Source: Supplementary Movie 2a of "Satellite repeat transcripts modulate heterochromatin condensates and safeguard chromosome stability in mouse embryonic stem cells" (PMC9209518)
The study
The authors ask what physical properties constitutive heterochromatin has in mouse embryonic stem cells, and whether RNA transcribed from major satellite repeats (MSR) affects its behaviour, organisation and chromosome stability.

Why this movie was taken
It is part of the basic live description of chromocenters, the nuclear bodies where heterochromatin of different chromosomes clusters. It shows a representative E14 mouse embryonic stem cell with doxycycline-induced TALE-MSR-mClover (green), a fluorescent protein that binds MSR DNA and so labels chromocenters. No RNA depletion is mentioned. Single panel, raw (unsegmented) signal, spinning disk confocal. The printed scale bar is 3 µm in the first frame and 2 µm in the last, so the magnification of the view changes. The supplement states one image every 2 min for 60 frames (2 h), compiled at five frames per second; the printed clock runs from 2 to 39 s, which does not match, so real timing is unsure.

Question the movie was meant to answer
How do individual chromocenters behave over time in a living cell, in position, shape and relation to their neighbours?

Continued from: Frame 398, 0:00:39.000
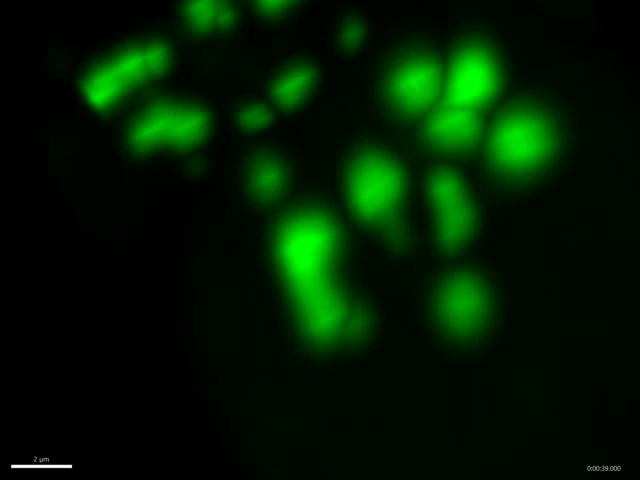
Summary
This mouse embryonic stem cell gathers the major satellite DNA of different chromosomes into chromocenters. Because TALE-MSR-mClover binds the repeats themselves, it follows the arrays directly. In other work, H3K9 methylation, HP1 and attachments to lamina or nucleoli help compact and tether them.

While the clock stays at 2 s, the view turns a full circle around one static volume, and apparent contacts form and break by overlap alone. From about 3 s, one new volume appears per clock second, 38 volumes in all counting the first. The chromocenters move mainly as a group, with reversals between about 4 and 14 s. The nucleus probably tilts and rocks, although drift contributes unknown motion.

Against this shared motion, two side chromocenters at nearly the same depth link by about 5 to 6 s, loosen near 10 s and again near 16 to 19 s, then draw from 2.8 to 1.9 µm between 25 and 34 s and stay joined to the end. A small body blends into the brightest chromocenter by about 9 s, and a dim focus becomes the tail of another after 20 s. A two-lobed small body, near the edge of the group, separates between about 18 and 34 s. A slender rod of heterochromatin persists, about 2.3 to 3 µm long and bowed from 20 s. Nothing rounds up.

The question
The movie answers it largely. Most chromocenters keep their shape and identity while being carried together: compare 3.892, 15.340 and 39 s, where the rod and most bodies remain. Some relations to neighbours do change: the side pair makes and breaks a link several times before a lasting join. Tilt explains this poorly, because other spacings shrink and recover around 28 to 30 s while this pair keeps closing. Other changes remain ambiguous: the pair that looked joined at 2 s was only overlapping, and the brightest chromocenter and its partner close from about 2.5 to 1.5 µm, perhaps partly by tilt.

Joining without rounding favours gel-like or very viscous behaviour, yet slow liquid remains possible. In mouse fibroblasts, heterochromatin foci also lacked hallmarks of liquid droplets formed by HP1 (PMC7163299). If each volume is 2 min, as the supplement states, the sequence covers about 74 min and the last approach took roughly 20 min. With no RNA depletion mentioned, MSR RNA's role is untested.

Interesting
The elongated heterochromatin domain stays slender and bowed, with a lower end that looked flattened in the turning views. It may be satellite arrays joined along a chromatin chain or stretched between attachments. I am fairly sure of its shape, unsure of its cause. Three-dimensional super-resolution with chromosome-specific FISH, then photobleaching one half, would test its composition and internal mixing.

The side pair joins, loosens and joins again, then fills its neck and shortens by nearly a fifth without rounding up. This could be slow or arrested coalescence. My confidence is moderate that they touch, low that their contents mix. Photoconverting one partner would show exchange; since TALE can unbind and rebind, a label fixed on chromatin, such as a photoconvertible histone, would be safer.

The nucleus appears to rock reversibly. Cytoskeletal forces could drive this, and foci crossing the edge of the volume fit tilt or drift. My confidence is moderate that motion is collective, low that it is active. Co-imaging the lamina with stage-fixed beads, with and without actin or microtubule inhibitors, would separate these.

